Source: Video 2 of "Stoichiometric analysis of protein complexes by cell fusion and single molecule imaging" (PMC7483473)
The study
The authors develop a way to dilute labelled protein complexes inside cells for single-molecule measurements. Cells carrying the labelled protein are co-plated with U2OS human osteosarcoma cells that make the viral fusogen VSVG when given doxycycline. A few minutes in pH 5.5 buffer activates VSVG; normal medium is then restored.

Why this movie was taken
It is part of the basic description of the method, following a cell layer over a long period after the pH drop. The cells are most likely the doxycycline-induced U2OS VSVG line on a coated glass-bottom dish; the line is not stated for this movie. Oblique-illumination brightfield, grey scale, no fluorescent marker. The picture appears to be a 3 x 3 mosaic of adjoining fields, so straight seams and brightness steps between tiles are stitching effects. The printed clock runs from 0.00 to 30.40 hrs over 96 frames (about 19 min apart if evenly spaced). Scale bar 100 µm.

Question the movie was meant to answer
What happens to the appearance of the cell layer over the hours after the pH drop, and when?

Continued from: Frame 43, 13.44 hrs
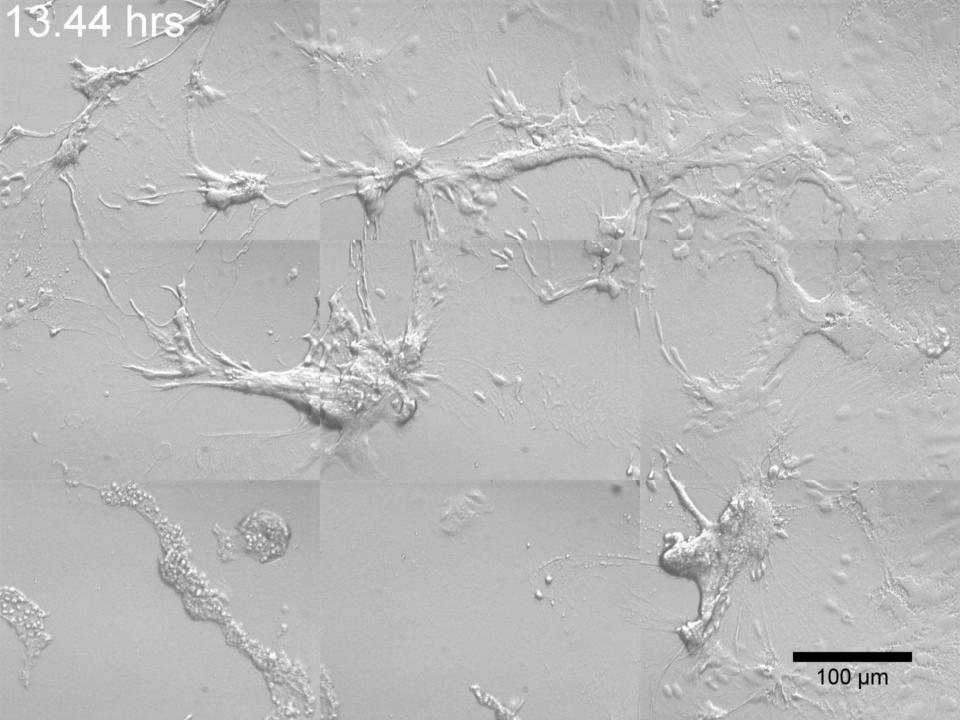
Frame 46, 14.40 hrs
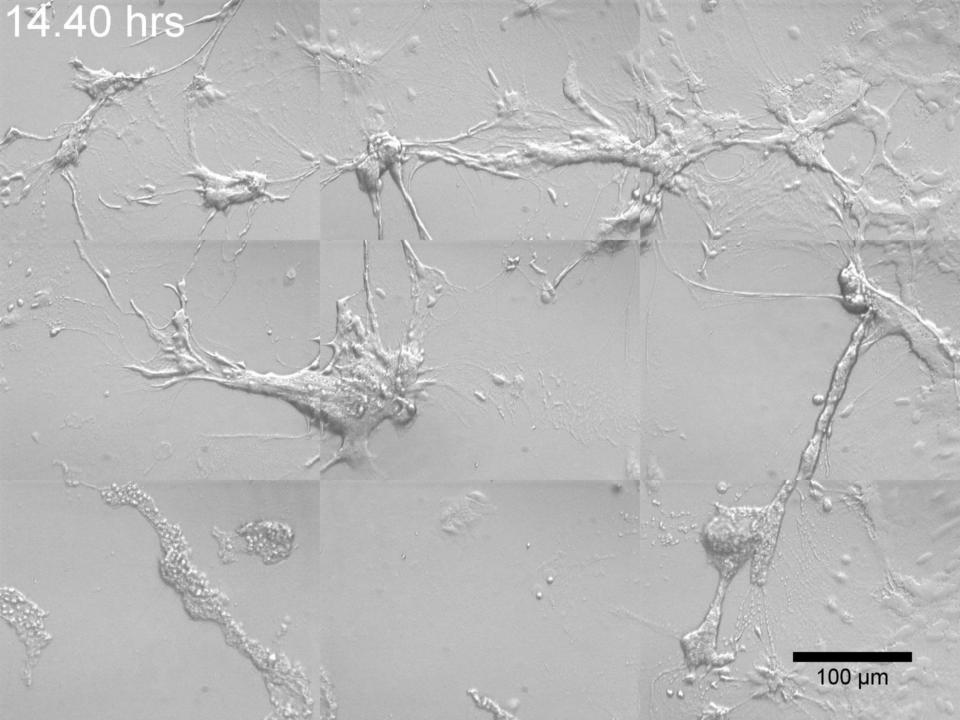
The syncytium is reducing its remaining layer to taut cables joined at compact nodes. The lower arch around the clear area pulls free of its surroundings by 13.76 hrs. It gathers into a node that travels roughly 120 µm to the Y-junction and rounds up there by 14.40 hrs, trailing a thin tether. Meanwhile, the granular mass beside the knot is drawn out into a thick column, then a narrow beaded cable, as bare glass opens on one side. Actomyosin contraction probably pulls the column as adhesions fail; the beading may be thick cytoplasm or nuclei passing into a thinning tube.

The knot moves mainly before 13.76 hrs, then stalls, probably held by its lower anchor. Its free arm retracts and its surface turns granular, perhaps the start of death.

The central edge tightens, drawing in nearby clumps, while new arches and nodes form farther out. The ribbed mass barely changes. The droplet-filled ball flattens, so "inert" was too strong for it.

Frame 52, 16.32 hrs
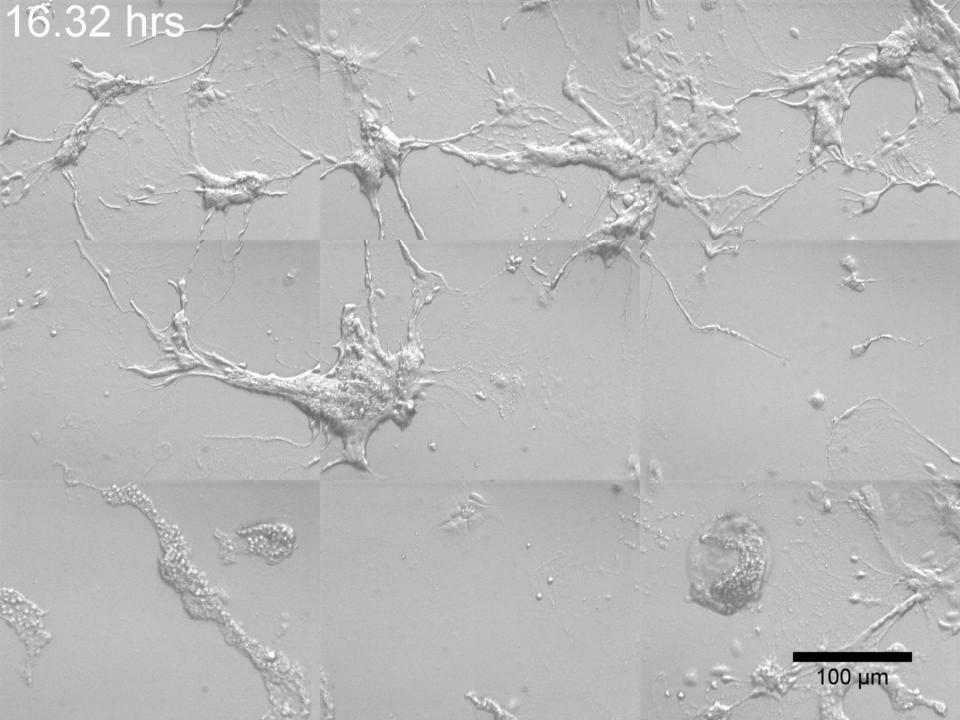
The syncytium's cable network now fails at its joints, and the freed pieces either collapse or are hauled outward. The column between the Y-junction and the knot narrows near the junction by 14.72 hrs and snaps by 15.04 hrs. Its lower part recoils as a bulb and is absorbed into the knot by 15.36 hrs. The lower anchor then lets go, and by 16.00 hrs its foot has been drawn in too, supporting my view that opposing anchors had stalled the knot.

The freed knot becomes a rounded body about 70–85 µm across, with granules crowded into a crescent beside a clear, swollen region. This looks like oncotic swelling or a large membrane blister, probably from failed ion and water control in a dying fragment.

The Y-junction node, no longer opposed by the column, is pulled outward and has left its site by 15.68 hrs, abandoning remnants and a slackened tether. The outermost layer collapses into thick cables and nodes, probably still under actomyosin tension, while the droplet-studded cord barely changes.

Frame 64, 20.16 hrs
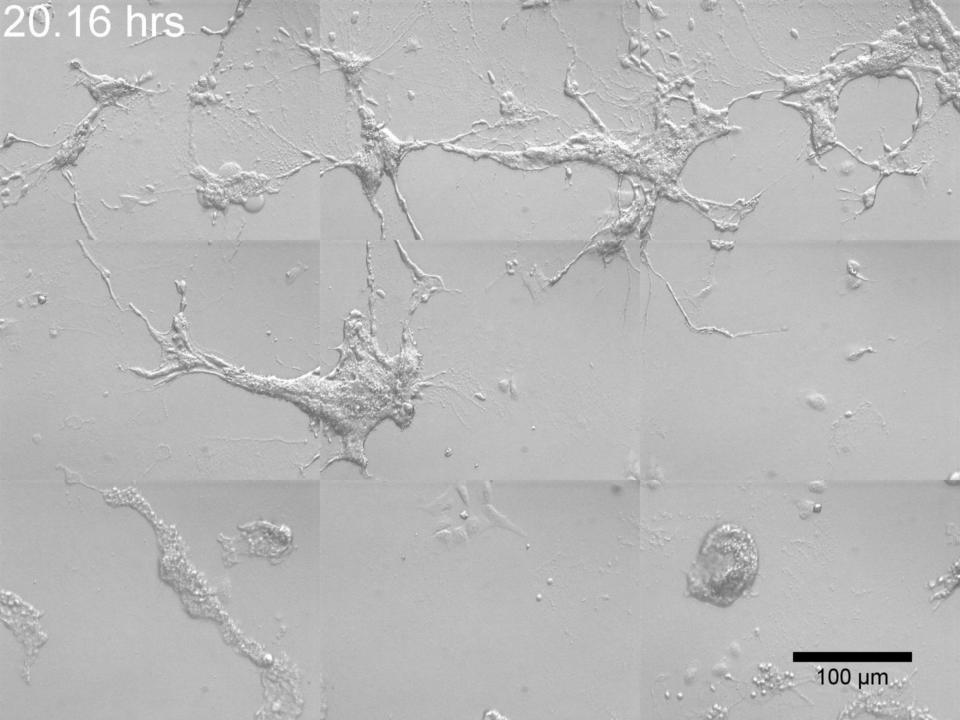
The syncytium has passed from widespread contraction to slow decay, with most surviving cables now nearly stationary. The last large movement comes early: the outer star-shaped node pulls off its anchors by 16.96 hrs and has largely left view by 17.60 hrs. The arched tether it leaves behind shortens and fades into beads. Elsewhere, a link between the central mass and its neighbour parts, and the neighbour's clear area becomes rounder, so some tension probably persists.

The swollen fragment keeps its clear region until about 18.88 hrs, then loses it and shrinks around its granules, probably because its membrane leaked or ruptured. One upper node suddenly becomes lumpy, with clear blisters, between 19.84 and 20.16 hrs, consistent with membrane failure and lytic death.

On the bare glass, a low patch that stayed behind when the contracting edge lifted off it around 11 hrs resolves into separate outlines by about 17.6 hrs. It then spreads as several thin, tapering cells from about 18.88 hrs. Because the patch held to the glass while the sheet peeled away, these are probably unfused survivors that lay within or beneath it, or small fusion products. Collapse of the syncytium therefore need not mean that every cell dies.

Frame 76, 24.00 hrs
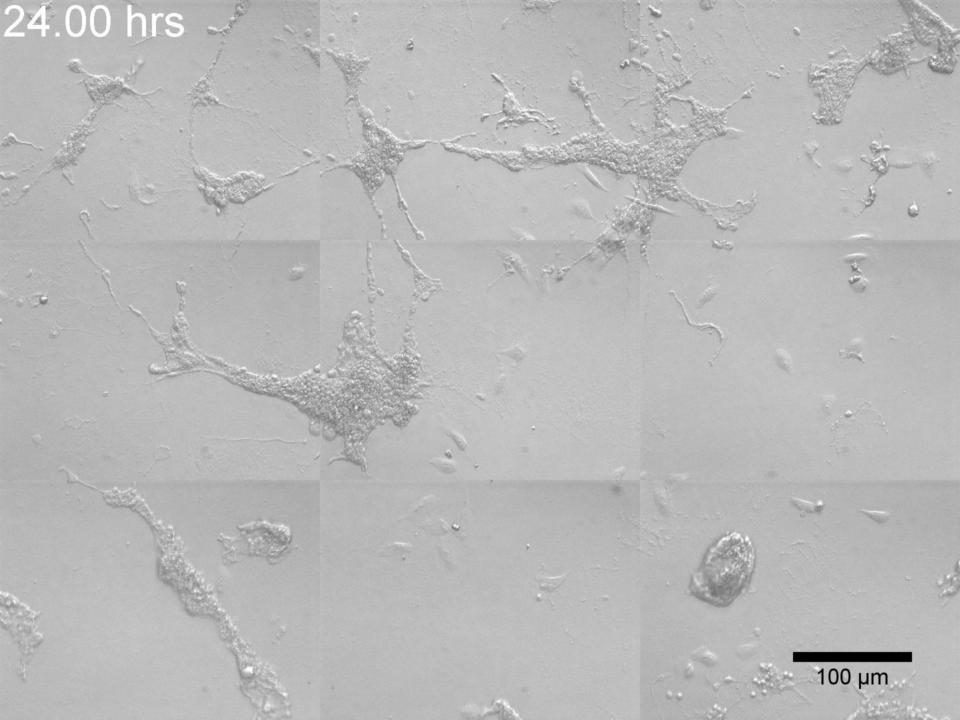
The remaining large syncytial masses now die one after another, so "slow decay" was wrong for them. Each goes through a brief blister stage and then collapses into a flat, granular remnant. The node already blistered at 20.16 hrs loses its blisters by 20.80 hrs. The ring-shaped mass breaks open by 20.80 hrs, swells locally and is granular by 21.44 hrs, when the node beside the central mass blisters. By 22.08 hrs the central and lower masses carry clear, round blisters, many 10–20 µm across, and by 22.72 hrs these have gone. This sequence fits lytic death: probably ion control fails, water enters, the membrane lifts off its cortex and then ruptures. Staggered timing suggests the masses were largely separate compartments despite linking cables. Afterwards the remnants keep their shapes, as expected once active tension is lost.

Meanwhile, thin, tapering cells become more widespread on the bare glass, changing shape and position, and some appear beside the dead central mass. This supports my suggestion of surviving unfused cells or small fusion products; no division is clearly seen.

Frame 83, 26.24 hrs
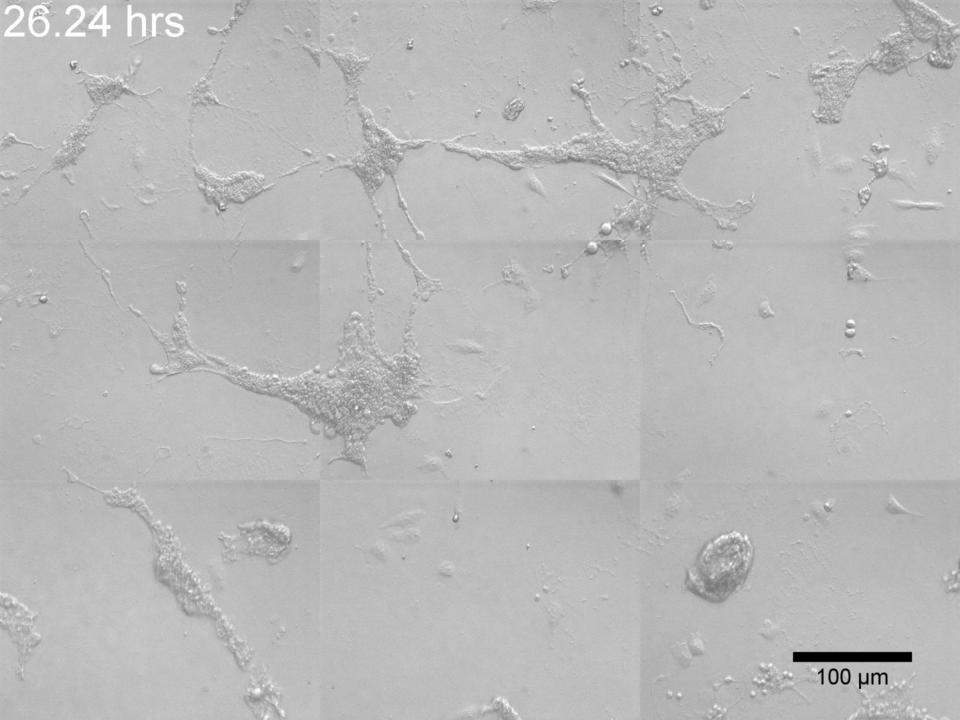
The surviving cells now carry the activity, and at least one has probably divided. A flat, oval cell on the bare glass rounds up in place between 25.60 and 25.92 hrs into a sphere about 11 µm across. By 26.24 hrs two equal spheres of 8–9 µm sit there, together close to the first one's volume. Rounding in place, then an equal split within about 19 minutes, fits mitosis and cytokinesis better than two cells meeting. Blebbing or apoptotic splitting remains possible, since no chromosomes are visible. In other VSVG-fused cells, nuclei carrying a mitotic marker are threefold rarer a day later (PMC8302681), so a dividing survivor is probably a single, unfused cell. One more cell, flat against the margin of the upper dead mass until 25.60 hrs, rounds up there from 25.92 hrs and could be entering mitosis or dying; it appears twice only because neighbouring image tiles overlap.

Other thin, tapering cells keep changing shape and position, so they remain adherent and motile. The large dead masses barely change, as expected without active tension. One small, star-shaped remnant holds its fringes until about 24.96 hrs, then curls into a compact oval by 25.92 hrs. It probably lost its anchors, through residual contraction, elastic recoil or a survivor pulling on it.

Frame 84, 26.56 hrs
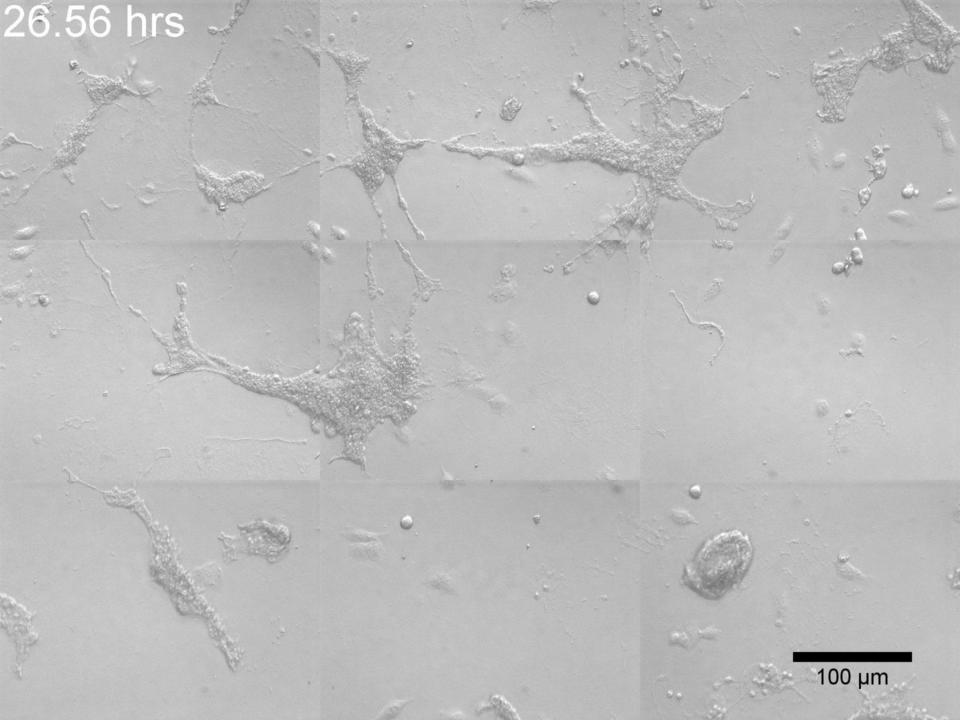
The survivors have rearranged widely while the dead syncytial masses hold their shape and position, but the change is too large for the printed 19 minutes. Many thin, tapering cells are gone from their former sites, and shorter, plumper ovals and several isolated bright spheres now lie elsewhere on the glass. Over the preceding hours the survivors needed about seven to ten ordinary steps, roughly two to three hours, to change this much. Unrecorded time is therefore the likeliest explanation, with the cells simply crawling, rounding and respreading at their usual pace. A medium change or sudden loss of adhesion is possible, but is not needed.

The paired spheres have gone from their site. One flat cell now lies beside it and another about 30 µm away. Daughters that had respread would look like this and a gap of hours would allow it, so division stays probable, although other crawling cells could have arrived instead. The rounded cell beside the upper mass has also gone from its place, so it flattened, moved or detached.

The long lower remnant loses its granular end clump, as might happen if a weak anchor on dead material failed.

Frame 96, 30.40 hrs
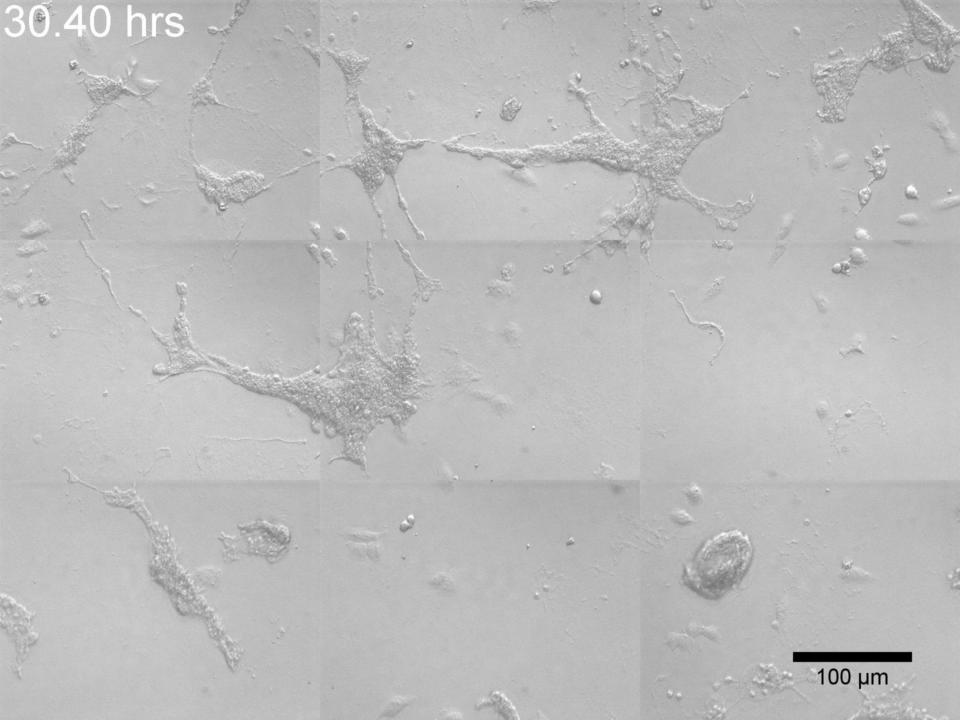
The collapsed syncytium is inert, while the survivors are still active wherever the movie gives new information. The printed clock runs on, but one identical picture is repeated from 26.56 to 29.76 hrs, so the apparent stillness of the cells over that span is not a biological pause. The images at 30.08 and 30.40 hrs are new, and differ from the repeated one by no more than an ordinary step. That picture therefore probably belongs near 29.76 hrs, and events during the preceding hours are unseen. The dead masses keep their outlines, tethers and granular texture in every new image, as expected of adhesive remnants without membrane integrity or contractile tension.

Survivors change shape within the last 40 minutes. Near the oval remnant, a sphere of about 11 µm becomes two touching spheres by 30.08 hrs, then a low, spread body by 30.40 hrs. On open glass, a second sphere of similar size is replaced by two smaller touching ones at 30.40 hrs. Both fit mitosis and cytokinesis, with daughters respreading in the first case, and match the flat cell that rounded and split earlier. Blebbing or apoptosis cannot be excluded without a nuclear marker. Most other thin or oval cells shift only slightly between these closely spaced images. No new layer has formed by the movie's end.

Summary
VSVG is a viral fusogen that acid switches on. In other work it merges neighbouring plasma membranes within minutes (PMC8302681), so joined cells share one cytoplasm. Here a near-confluent sheet of distinct cells at 0.00 hrs lost most visible borders by 0.32 hrs, with about two-thirds of the total loss of relief in that first step, and kept levelling until about 1.6–1.9 hrs, as expected of large syncytia. The thin layer stayed unbroken to 3.84 hrs, though granules were spreading from about 3 hrs. Probable vacuoles then formed, a free edge swept in by 4.16 hrs, and the sheet tore, then tore again by 8.32 hrs. From about 10 to 17 hrs it pulled into thick masses and cables, some of which straightened, snapped and recoiled; actomyosin tension probably drove this. From about 20 to 22.7 hrs the large masses blistered and collapsed in turn, consistent with lytic death. Thin, separate cells, probably unfused survivors or small fusion products, spread on bare glass from about 18.9 hrs, and at least one probably divided near 26 hrs. One identical picture is shown from 26.56 to 29.76 hrs, so those hours are effectively unrecorded; the last two images show survivors still changing. No new layer formed by 30.40 hrs.

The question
After the recorded start, the layer goes from separate cells to a smooth sheet (0.00 to 1.92 hrs), coarsens and tears (about 3 to 8.6 hrs), contracts into cables and nodes (about 10 to 17 hrs), and ends as granular, apparently dead remnants with scattered small cells (about 20 to 26.24 hrs, still so at the end). The movie answers clearly what happens to the layer's appearance and when, for this one field, except in the repeated stretch. It answers only partly why. Fusion is inferred here from vanishing borders, without a membrane or cytoplasmic marker. The study's companion fluorescence movie supports it: a cytoplasmic protein spreads from scattered cells to a nearly even level across a large field by about 40 min. No cells without VSVG or kept at neutral pH are shown, so acid injury cannot be separated from fusion, and the exact interval between acid and clock zero is not stated.

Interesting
First, the syncytium tears repeatedly, and some cables straighten before snapping (tears by 4.8 and 8.32 hrs, a cable by 11.84 hrs). Fusion may join many contractile cortices into one sheet that outpulls its adhesions. I am fairly confident of tension, less so of its source. Blebbistatin or a ROCK inhibitor, added after fusion, should delay tearing, and laser cuts would measure recoil.

Second, linked masses blister and collapse at different times (about 20 to 22.7 hrs), so they may be separate compartments despite their cables. Lytic death is likely, its pathway unknown. A membrane-impermeant DNA dye would time each rupture, photoactivated GFP would test cytoplasmic continuity, and osmotic protectants or death-pathway inhibitors would test mechanism.

Third, small, separate cells outlive the sheet. Several come from a patch that stayed on the glass when the contracting edge lifted off it around 11 hrs, so they were probably never joined to it. In the companion movie, small dark areas stay empty of the spreading protein to 106 min, as unfused cells or gaps would. Three times a sphere gives way to a touching pair of smaller ones (26.24, 30.08 and 30.40 hrs), once after a flat cell rounded in place. Division is probable, and would favour unfused cells because fused ones show fewer mitoses elsewhere (PMC8302681), but blebbing or apoptosis is not excluded. Surface VSVG staining, a nuclear label and mixed two-colour cells would show whether they are unfused and dividing, and a second acid pulse whether they can still fuse.

